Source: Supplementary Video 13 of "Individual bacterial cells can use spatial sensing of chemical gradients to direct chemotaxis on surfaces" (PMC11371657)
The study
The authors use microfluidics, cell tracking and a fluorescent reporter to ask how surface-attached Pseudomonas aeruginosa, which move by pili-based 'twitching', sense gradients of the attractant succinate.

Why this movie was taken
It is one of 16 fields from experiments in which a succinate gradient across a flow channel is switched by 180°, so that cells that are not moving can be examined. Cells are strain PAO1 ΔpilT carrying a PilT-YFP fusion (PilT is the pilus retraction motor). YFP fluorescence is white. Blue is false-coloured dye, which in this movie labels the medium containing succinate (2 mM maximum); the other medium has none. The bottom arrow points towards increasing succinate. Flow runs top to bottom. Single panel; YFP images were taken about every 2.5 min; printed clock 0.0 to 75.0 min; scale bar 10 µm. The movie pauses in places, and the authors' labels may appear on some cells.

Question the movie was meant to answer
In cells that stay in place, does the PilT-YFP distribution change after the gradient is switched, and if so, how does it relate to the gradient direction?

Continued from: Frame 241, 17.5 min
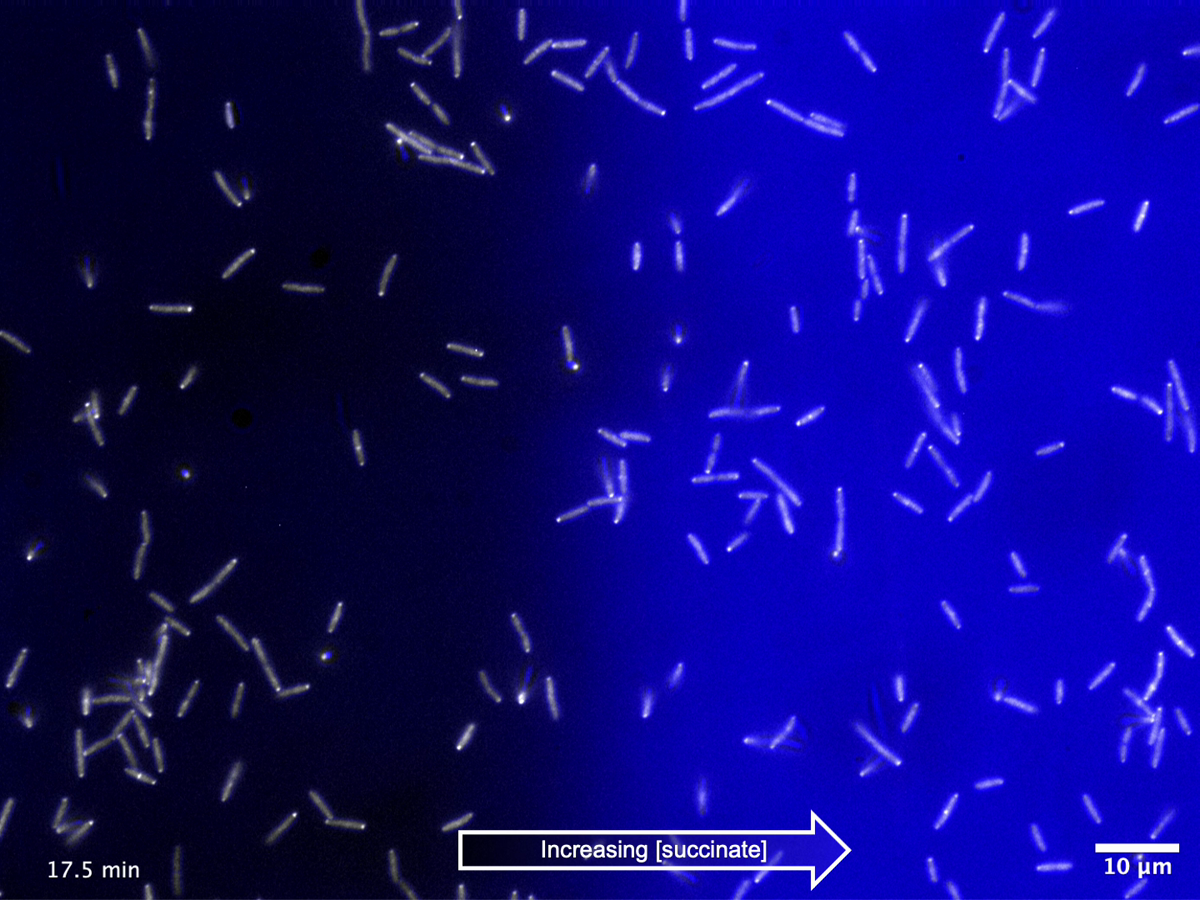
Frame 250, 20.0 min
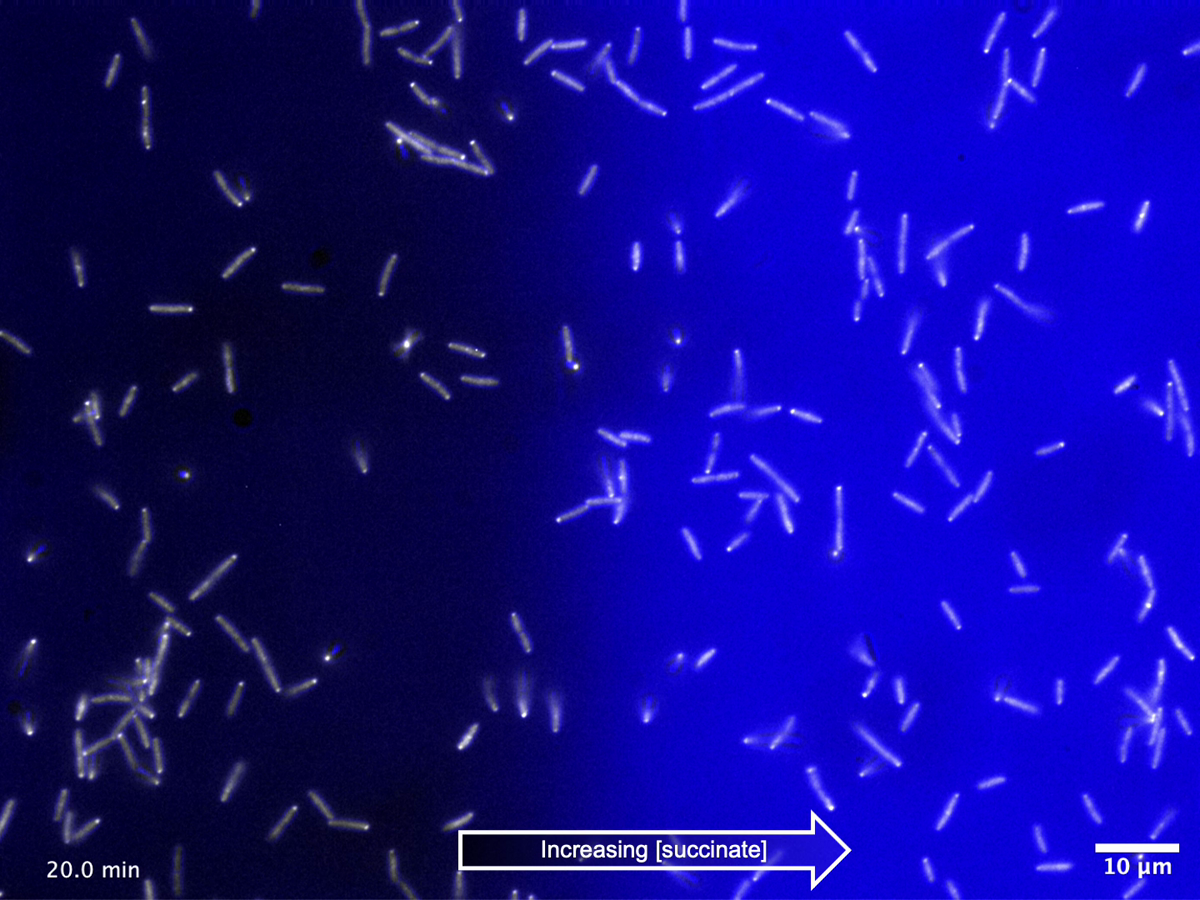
Before the switch, changes in attachment dominate and the gradient still runs in its original direction. At the low-succinate edge of the transition zone, two previously flat neighbouring rods lift their upstream ends out of focus while their downstream poles stay near the surface, probably because each is held mainly at one end. The isolated rod with a mid-cell PilT-YFP focus also tilts, leaving only its downstream pole sharp. None of these apparent shifts shows PilT moving between poles.

Division continues: the rod just upstream of the tilting pair now shows a mid-cell gap, probably a forming septum. On the high-succinate side, a long rod now reads as two kinked daughters, and two overlapping rods have separated.

The kinked pair at the transition-zone edge remains informative. Its outer daughter lies largely along the gradient and still holds its focus at the low-succinate pole, giving a useful before-switch reference if it stays attached.

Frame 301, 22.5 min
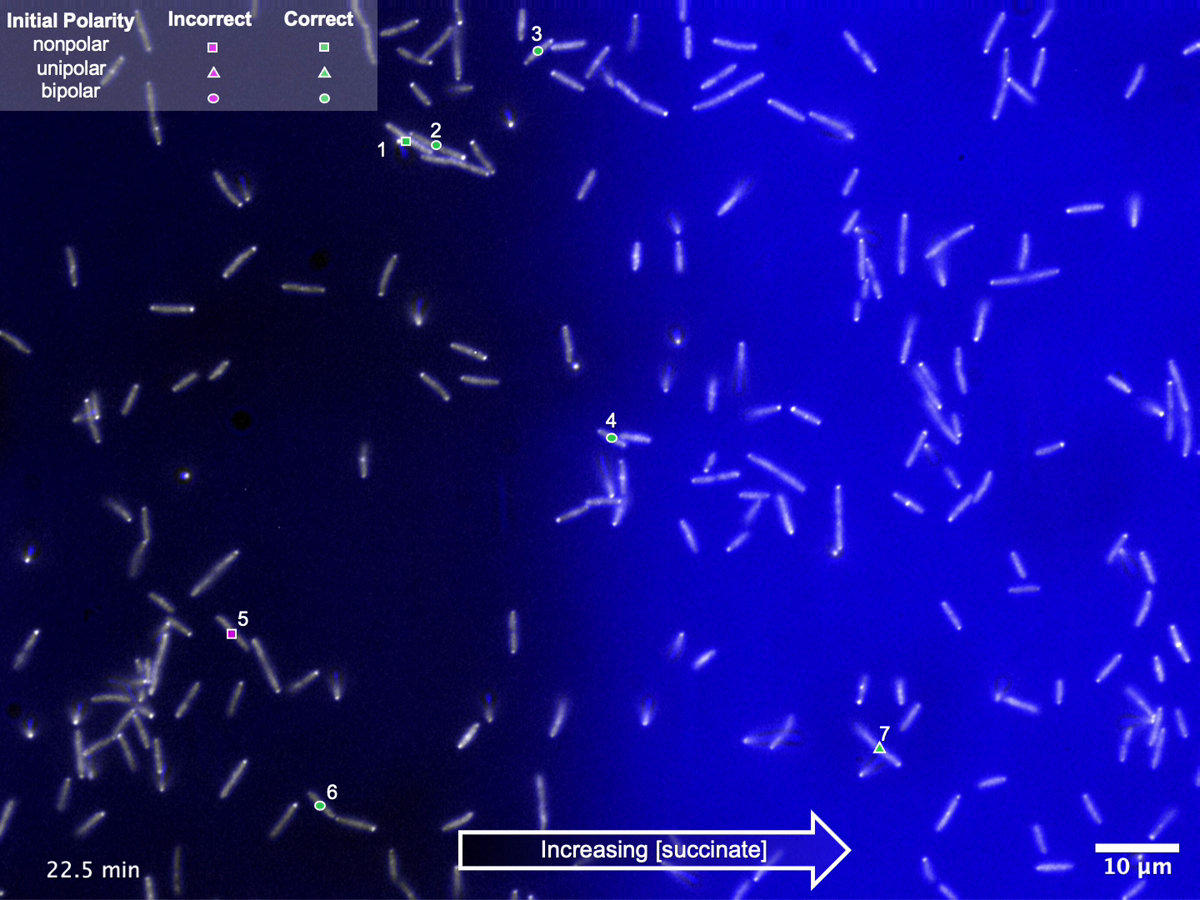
The population is still in its original succinate gradient, and no coordinated PilT-YFP shift is visible. Seven attached cells are now marked as initially nonpolar, unipolar or bipolar for PilT, in both low- and high-succinate regions. "Correct" and "incorrect" probably score each cell's change against the gradient, but the frames do not define the rule. The marks cannot be a response to the switch seen so far.

Loose attachment still mimics repolarization. The isolated low-succinate rod that had tilted lies flat again and its mid-cell focus is back, supporting the view that this PilT pool was hidden rather than lost. On the high-succinate side, a half-lifted rod now lies flat along the gradient, apparently having swung about its anchored pole.

A nearby low-succinate rod with a mid-cell gap has been replaced by a short one at a new angle, perhaps a remaining daughter. The outer daughter of the kinked pair at the transition zone keeps its low-succinate focus.

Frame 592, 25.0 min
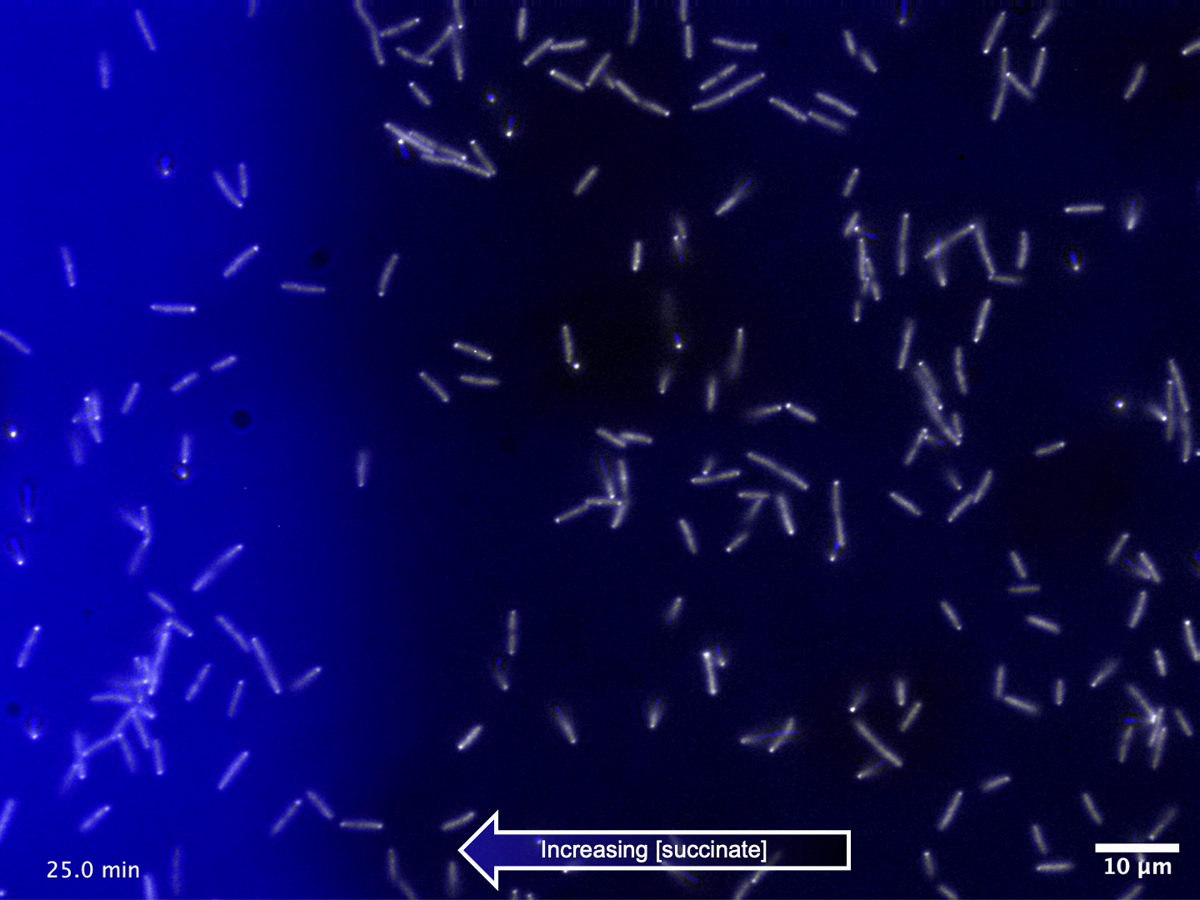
The succinate gradient has now reversed around cells that stay put, so the real test begins. Each pole that faced lower succinate now faces higher, and the cells also feel a step in time: those on the former low side are suddenly bathed in succinate, while those opposite have largely lost it. If cells compare succinate along their length, PilT should shift relative to the new direction in both groups.

There is no collective PilT-YFP shift yet. Marked cell 5 remains only weakly polar, and nearby rods keep their dominant poles, so these pools outlast the reversal itself. Repolarization probably takes longer. Most foci look a little fainter in this image, including both poles of several cells, which suits a slight loss of focus better than loss of PilT.

The steepest dye transition now lies about 30 µm further toward the former low side, near cell 6. The kinked pair, and marked cell 4 just upstream of it, therefore sit in a shallower part of the profile and are weaker tests than I expected. Cell 6's neighbour, which had pivoted round to lie end to end with it, has moved clear, while the isolated mid-cell-focus rod has tilted again, showing mainly its downstream pole.

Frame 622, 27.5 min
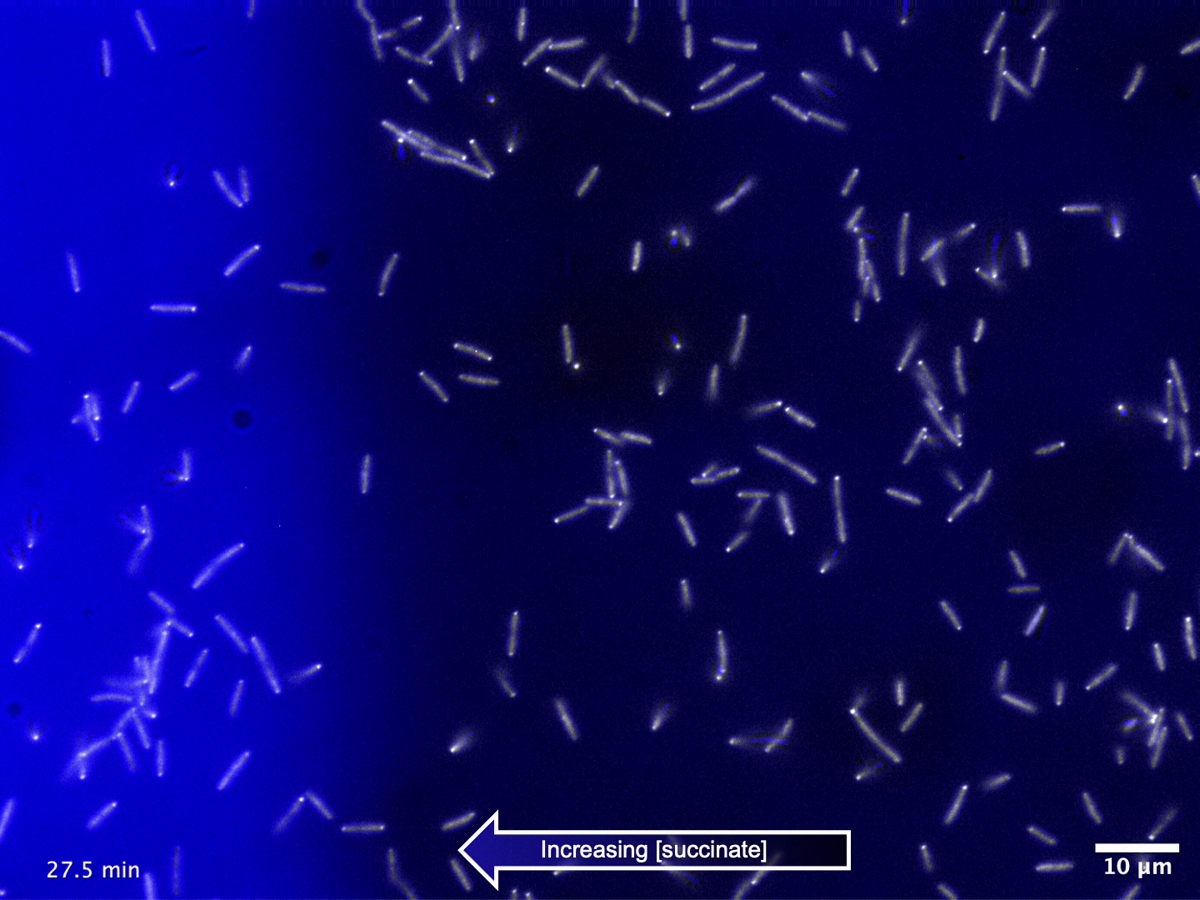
The reversed succinate gradient is now firmly in place, and the first marked cell shifts its PilT. Cell 4, lying diagonally to the gradient and shifting only about 0.5 µm, had a slightly brighter pole on the formerly richer side before the switch. Now that pole has lost more than a third of its signal, while the pole facing the newly rich side has brightened by about 40% into a clear focus. The change has the direction expected if the cell compares succinate between its ends. It is one cell, in a shallow part of the profile, and some tilt of its fading end is possible.

Most flat rods on both sides keep their earlier polar foci, so there is no population-wide re-sorting within one image interval.

Other apparent polarity changes come with tilt. At the transition, the isolated rod that had lifted lies flat again, bringing its upstream end back into focus. Further into the succinate-poor side, a flat rod lifts, leaving one bright pole. A small rod on the rich side shows a brighter focus facing low succinate, but its other end is blurred.

Growth and turnover continue. A long rod on the rich side bends near its middle, perhaps as it divides, and a cluster on the poor side partly breaks up.

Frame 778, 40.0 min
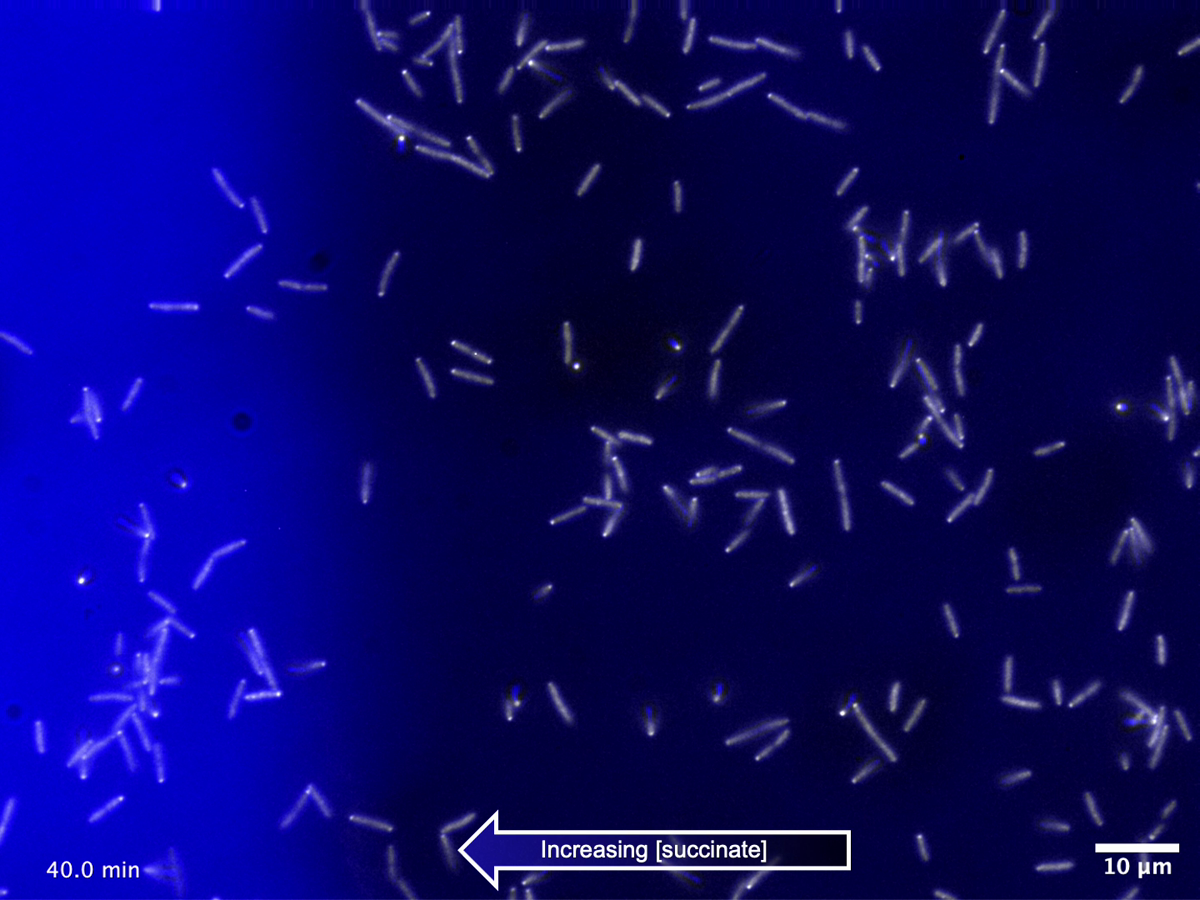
A minority of cells now repolarize, mostly toward higher succinate, while the rest keep their PilT-YFP balance. By 30 to 35 min, marked cells 1, 2 and 3 each carry a brighter focus at the pole facing the newly rich side. Cell 3 hardly moves meanwhile, and its opposite pole has dimmed. Cell 4 keeps its reversed balance to 32.5 min, then both poles weaken. Cell 7, bright only at its downstream pole before the switch, has a focus at its other, up-gradient end from 30 min, although that end was blurred by tilt earlier. Cell 5 goes the other way: its down-gradient pole brightens by 35 min, and it then leaves its place, probably toward that side. Cell 6 is hidden by a neighbour's bright pole.

Many rods do not respond. In the transition zone, one lying almost along the gradient keeps balanced poles, and on the rich side a diagonal rod keeps its brighter pole facing low succinate.

Movement follows PilT in some cells. Cell 1 crawls about 4 µm toward its brightened pole, up-gradient and upstream, and cell 2 slides the same way. In the poor region a long rod also relocates about 3 µm upstream and toward the rich side by 35 min. Flow would oppose all three, so pilus retraction is the likely motor.

The bent rod on the rich side now has a sharp kink, supporting division.

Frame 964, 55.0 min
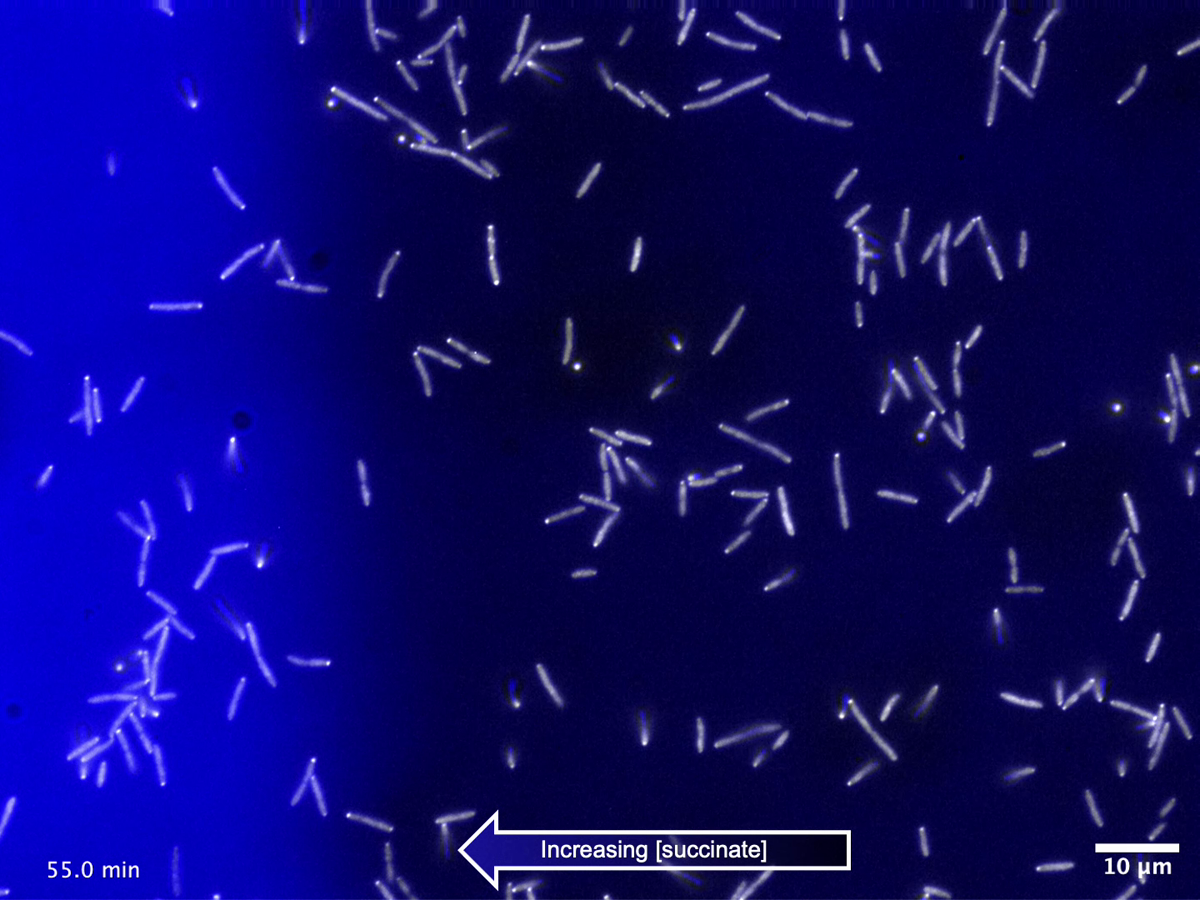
More cells are crawling, and some shift PilT up-gradient as they do. Marked cell 1 crawls a further 3 µm up-gradient and upstream with a bright leading pole. At the low-succinate edge of the transition zone, one of two parallel rods creeps about 5 µm along its axis, up-gradient and against the flow. Flow would push these cells the other way, so pilus retraction is the likely motor. The crawler ends beside a neighbour's pole, so its own leading focus is ambiguous there. Its nearly stationary partner is clearer: brighter at its down-gradient pole before the switch, it is now brighter at the up-gradient one. Cell 7 keeps the focus at its up-gradient pole.

Neither direction nor PilT is uniform. On the rich side of the zone, one rod slides downstream and down-gradient with a bright leading pole, perhaps helped by flow. A short rod apparently goes up-gradient until 47.5 min, then turns back. These cells no longer isolate spatial sensing, because moving adds changes over time. Many rods that stay put still show no shift.

A newcomer near the zone shows one focus while tilted at 52.5 min but both poles once flat, again showing that tilt can mimic polarity. The kinked rich-side rod has become two daughters.

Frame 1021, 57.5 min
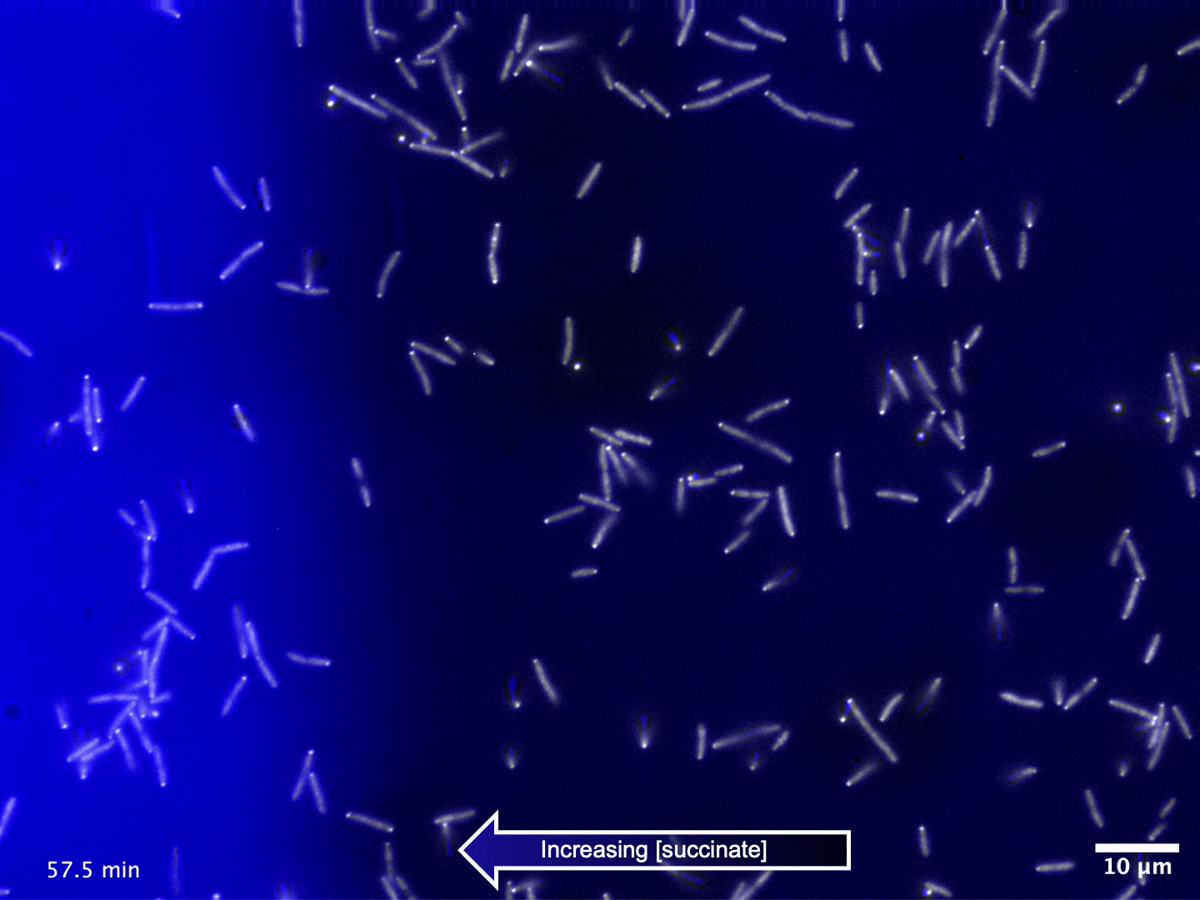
Most stationary cells keep their PilT-YFP arrangement, more than 30 min after the reversal. In the transition zone, a rod lying along the gradient keeps its brighter low-succinate pole, while another on the rich side keeps roughly balanced poles. Their stability suggests that the response to gradient direction is limited to a minority of cells.

Cell posture changes more than PilT. Within the zone, a rod leaning toward its neighbour swings nearly parallel to the flow, lifting its upstream end. Its sharp lower pole now overlaps that neighbour's middle, so the bright spot there is probably not a new mid-cell PilT pool. Just downstream, a tilted cell with one bright pole gives way to a flat rod slightly upstream; this may be the same cell settling, or a replacement.

Division continues. At the low-succinate edge, the rod whose up-gradient pole had brightened splits into two short rods, and the up-gradient daughter keeps that focus at its outer, older pole. Another rod has a clear mid-cell gap, probably a septum. Elsewhere, cells arrive and leave, further shrinking the set that can be compared over time.

